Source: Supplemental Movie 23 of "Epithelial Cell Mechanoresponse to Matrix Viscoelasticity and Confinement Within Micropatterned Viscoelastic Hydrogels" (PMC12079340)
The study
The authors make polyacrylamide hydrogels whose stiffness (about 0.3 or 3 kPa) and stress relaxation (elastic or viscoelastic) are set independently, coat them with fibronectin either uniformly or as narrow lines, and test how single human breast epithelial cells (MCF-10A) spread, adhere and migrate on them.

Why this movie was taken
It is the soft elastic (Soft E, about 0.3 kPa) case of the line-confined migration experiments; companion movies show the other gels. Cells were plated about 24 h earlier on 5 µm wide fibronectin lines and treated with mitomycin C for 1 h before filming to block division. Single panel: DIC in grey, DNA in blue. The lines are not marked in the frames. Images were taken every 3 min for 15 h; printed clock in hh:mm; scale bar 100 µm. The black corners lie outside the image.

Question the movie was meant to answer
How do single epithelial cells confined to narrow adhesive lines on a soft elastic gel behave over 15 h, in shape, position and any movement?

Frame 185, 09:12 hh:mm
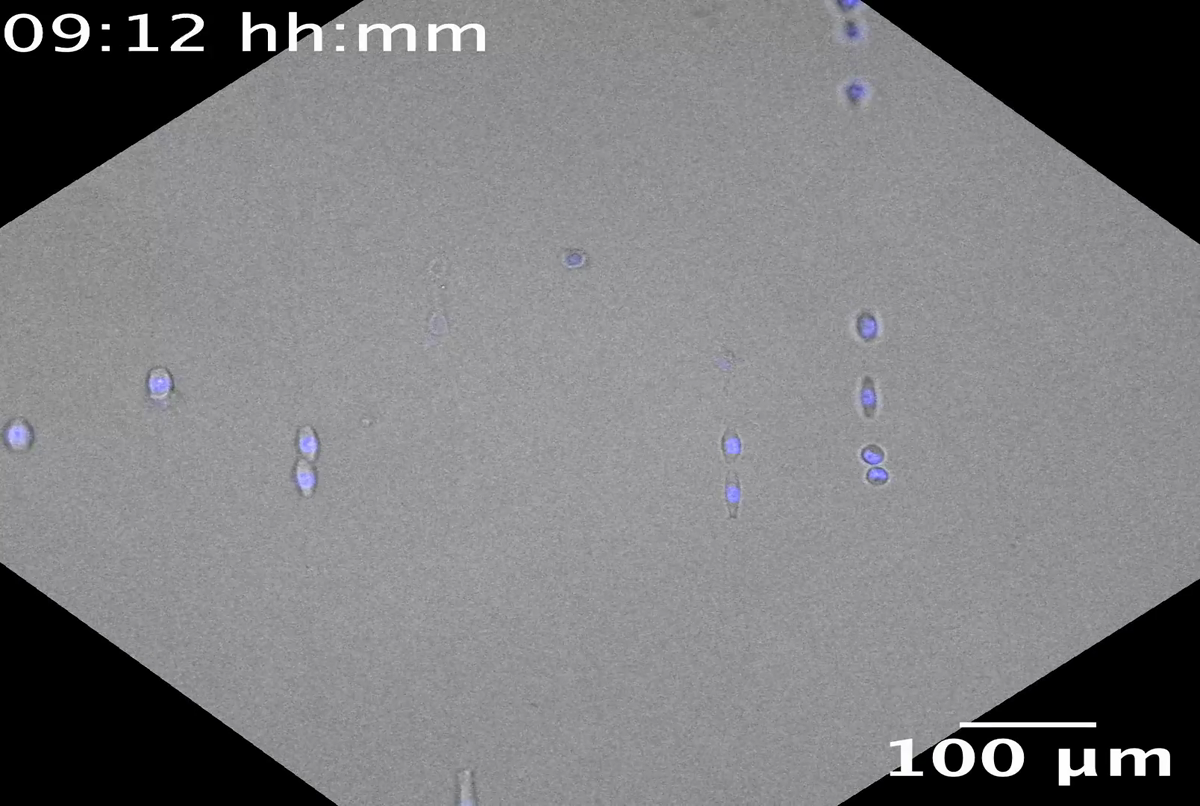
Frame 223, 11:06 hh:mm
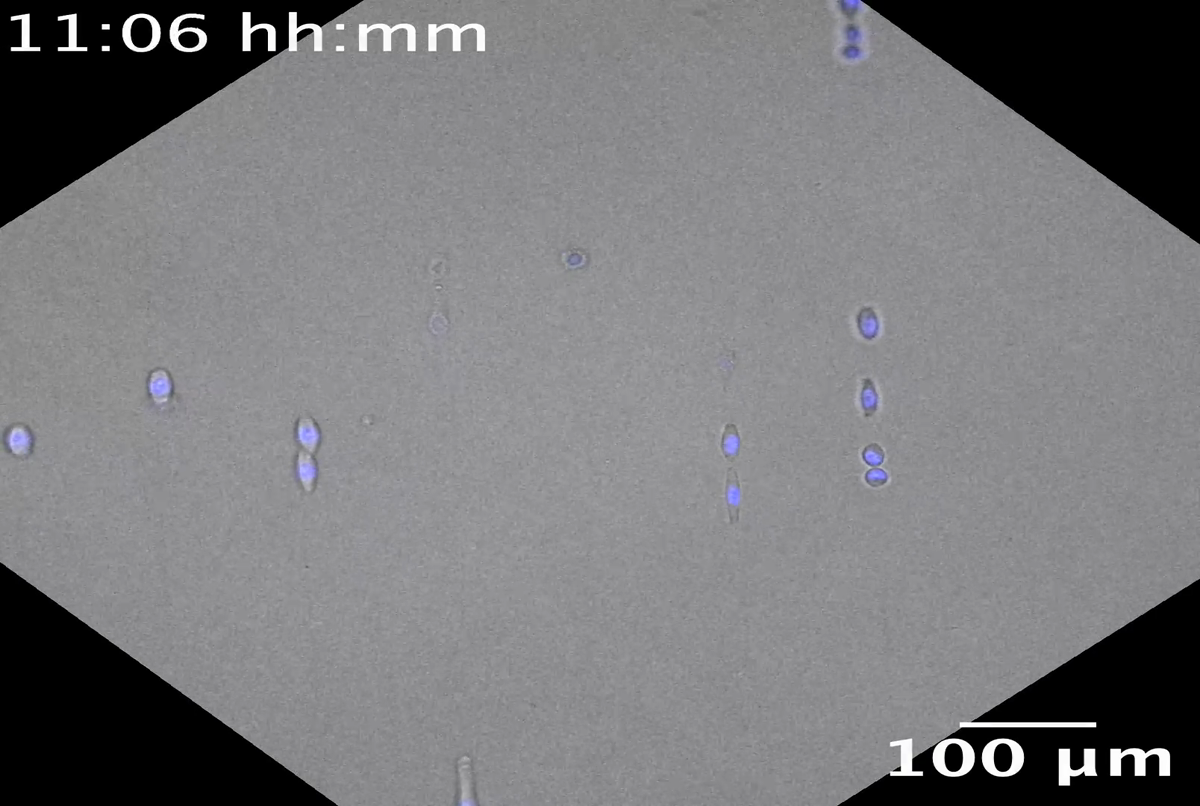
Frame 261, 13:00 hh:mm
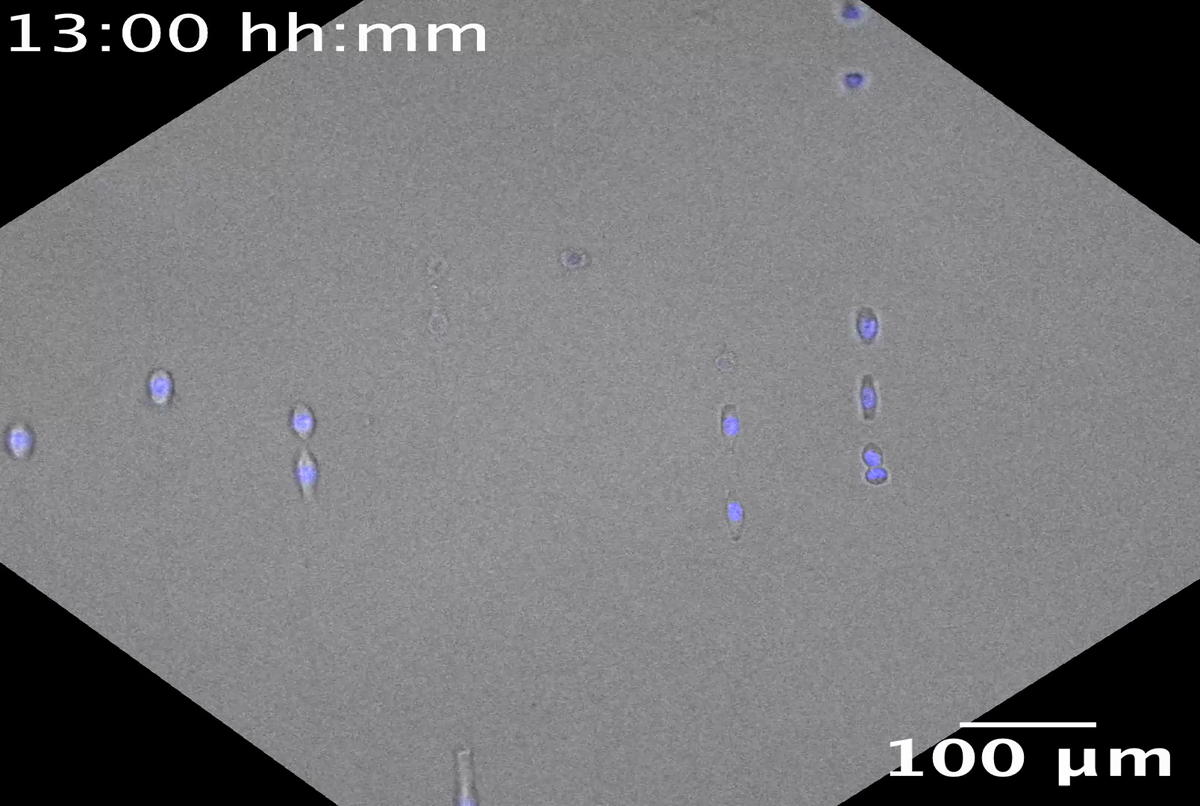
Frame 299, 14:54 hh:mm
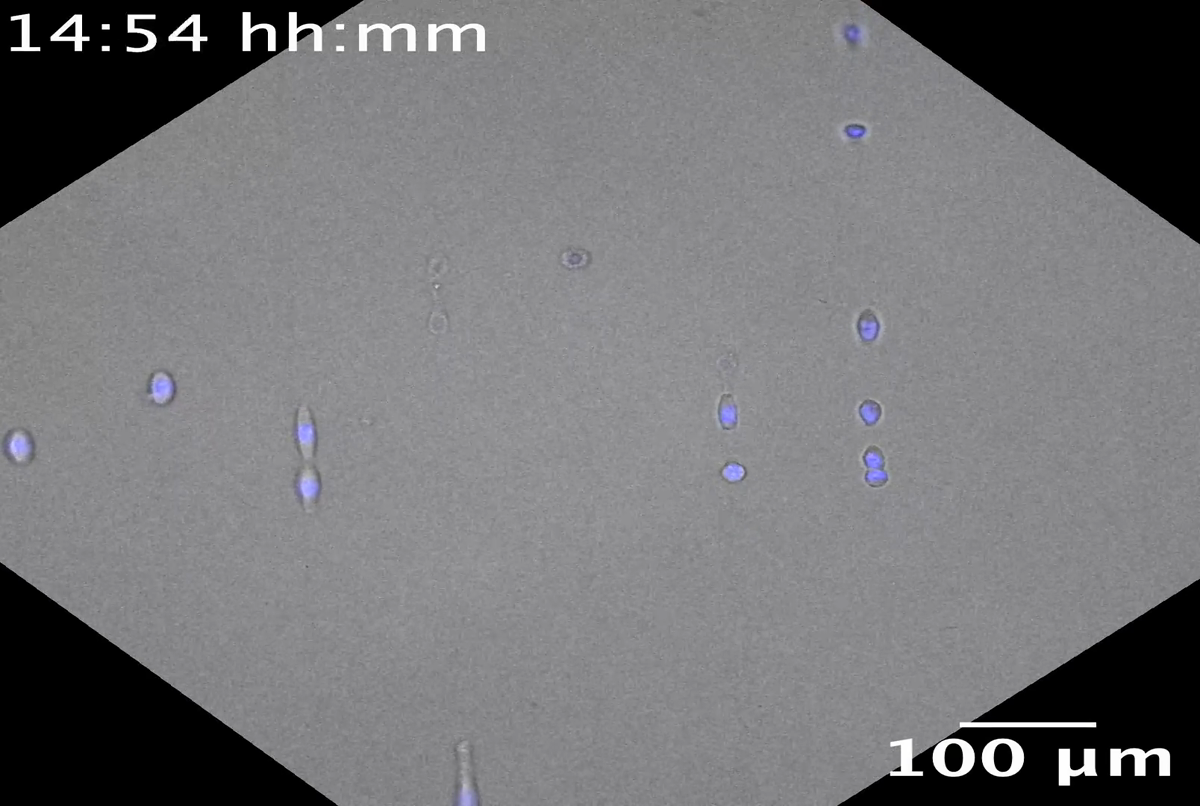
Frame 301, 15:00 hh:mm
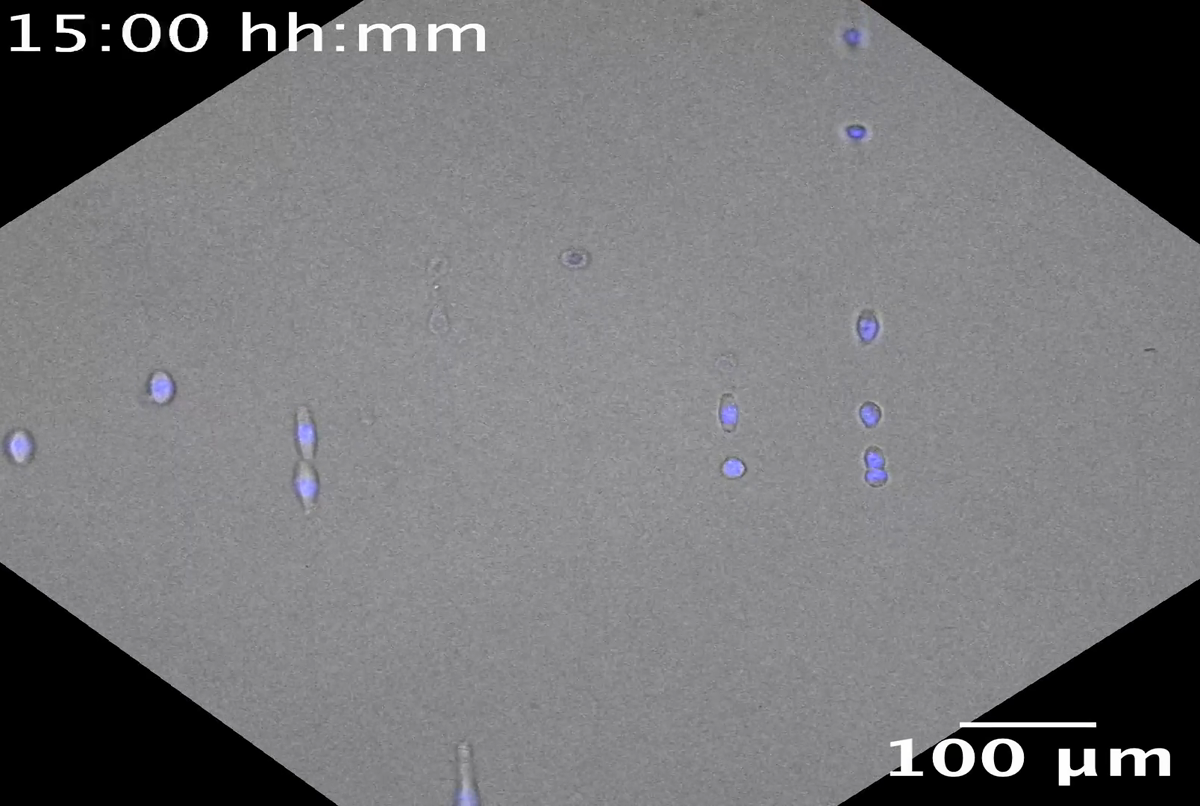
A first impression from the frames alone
Fast return run of a compact cell that is pointed in front, as if towed. Seen: after moving away until about 13:40, the cell runs back about 67 µm in an hour along the same line, as a short teardrop that becomes nearly round. The notes place its point in front at 14:03–14:30. Known: mesenchymal crawlers usually have a broader front and tapering rear. Inference: a forward point with a rounded body could be a narrow leading protrusion on a 5 µm line, or a retraction fibre or membrane tether left when the two cells parted, now reeling the weakly attached cell back. The middle cell hardly moves, but a firmly anchored cell would not need to.

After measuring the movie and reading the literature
Round cell runs back behind a narrow front
On a narrow adhesive line one breast cell that had wandered off rounded up, slowed for about half an hour and then ran back towards its neighbour behind a short narrow tip; crawling is the more likely cause, but whether a thread too thin to see pulled it was not tested.

What could not be tested comes first: no membrane or actin label and no cutting experiment exists here, so the cause of the run is inferred, from one cell.

The event itself is real. The lowest cell of the column leaves its neighbour, becomes compact and turns at 13:33. For 27 minutes it is round and slow, creeping 9.6 px. At 14:03 a dark narrow tip appears on the side facing the neighbour, in the same frames as the speed rises, and the cell covers 61.7 px in the last hour. The movie is stretched sideways by about 1.49, so this is about 67 µm, or 45 µm if the bar is used directly. Drift does not explain it. Only 2 of 21 tracks in this movie moved more than 40 px in an hour.

Crawling with reversal is favoured, at about 0.72. The cell is slowest at the largest gap and faster later, which a passive spring would not give. No thread is sustained in the gap, though one short bridge between another pair is detected by the same test, and that pair was not drawn back together. In Stiff E, one run has the same round body and narrow front while leaving the cells it had just parted from. In Stiff V, one cell with no other tracked cell on its line reverses unaided.

Several results go the other way. Within the run the cell is faster at larger gaps (r = +0.46). Gap scores exceed noise in isolated frames, most at frame 284. Both returns of this cell, 2 of 2, are towards the neighbour, and the middle cell briefly moves towards the runner, though within its earlier oscillation. A second Stiff E example had another cell far ahead on its line, the Stiff V shuttling cell also returned towards a neighbour, and neither Stiff V cell viewed had a forward point. So the forward point is seen in 2 returns of one Soft E cell and 2 Stiff E runs; I claim nothing wider. A thin, actively shortening tether keeps about 0.1-0.15.

The paper says cells on soft lines oscillate about their centre and counts direction changes; it does not describe this run, a burst well above the Soft E line mean of about 0.25 µm/min. Rest and reversal on lanes are known. The two turning places lie within 8 px, which would fit a footprint or a flaw in the line; neither was tested.

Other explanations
1) Cell-cell membrane tether or shared retraction fibre reeling the cell in (about 0.15). For: direction in 2 of 2 returns; forward point; r = +0.46 in the run; isolated above-noise gap scores; the middle cell moves towards the runner in frames 292-296, up to 29 px/h. Against: no sustained thread; slow at largest gap; the middle cell oscillated up to about 45 px/h in hours 5-12 anyway and moved away in frames 281-290; the 1 control pair stayed apart after its thread vanished. Limit: the control shows only that a short bridge (about 20 px window) is visible; a thinner thread, or a motor-driven one with constant pull, is not excluded. 2) Own retraction fibre or deposited track on the line as rail or anchor, no link to the neighbour (about 0.11, may accompany crawling). For: two turns 8 px apart; retraces its path. Against: no visible fibre; untested. 3) Flow, drift or loose cell (about 0.02): opposite motions, stationary cells.

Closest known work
PMC11062138 (passages opened) is the nearest: cells on 1D lanes switch between moving and resting states, reverse spontaneously, and may turn at lane ends or in remodelled tracks. Same: rest then reversal on a line. Differs: its examples are mainly MDA-MB-231, not epithelial cells on very soft gel, and the passages read do not describe a round body with a forward point. PMC7153896 (abstract only): depolarisation at a lane end and delayed repolarisation; differs in having defined ends. PMC8257581 (abstract only; described): shuttling within a deposited footprint, not measured here. PMC12079340 (source): oscillation and speeds, not this event. Two searches on tether-driven or fibre-guided return gave no match, which is weak evidence. Left as new: one example of a compact MCF-10A cell on a soft line returning with a forward tip.

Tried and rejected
Thread by frame-wise and averaged column profiles: nothing sustained, several single-frame exceedances; the averaged profile is within noise on the line, while the cell-free control below reaches -2.6, probably from the line mark, so averaging is not clean. Spring test of speed against gap: sign depends on the window. Line end at the turn: averaged DIC shows marks continuing below, with a kink near y = 585 px; a local flaw is not excluded. Drift rejected. Automatic outlines fail near frames 251-262 and were not used. Withdrawn from my first draft: that the Stiff E run in frames 24-44 had no cell ahead (a check shows one), that the shape is 'common', and that the cell was 'almost still' (it crept 9.6 px).

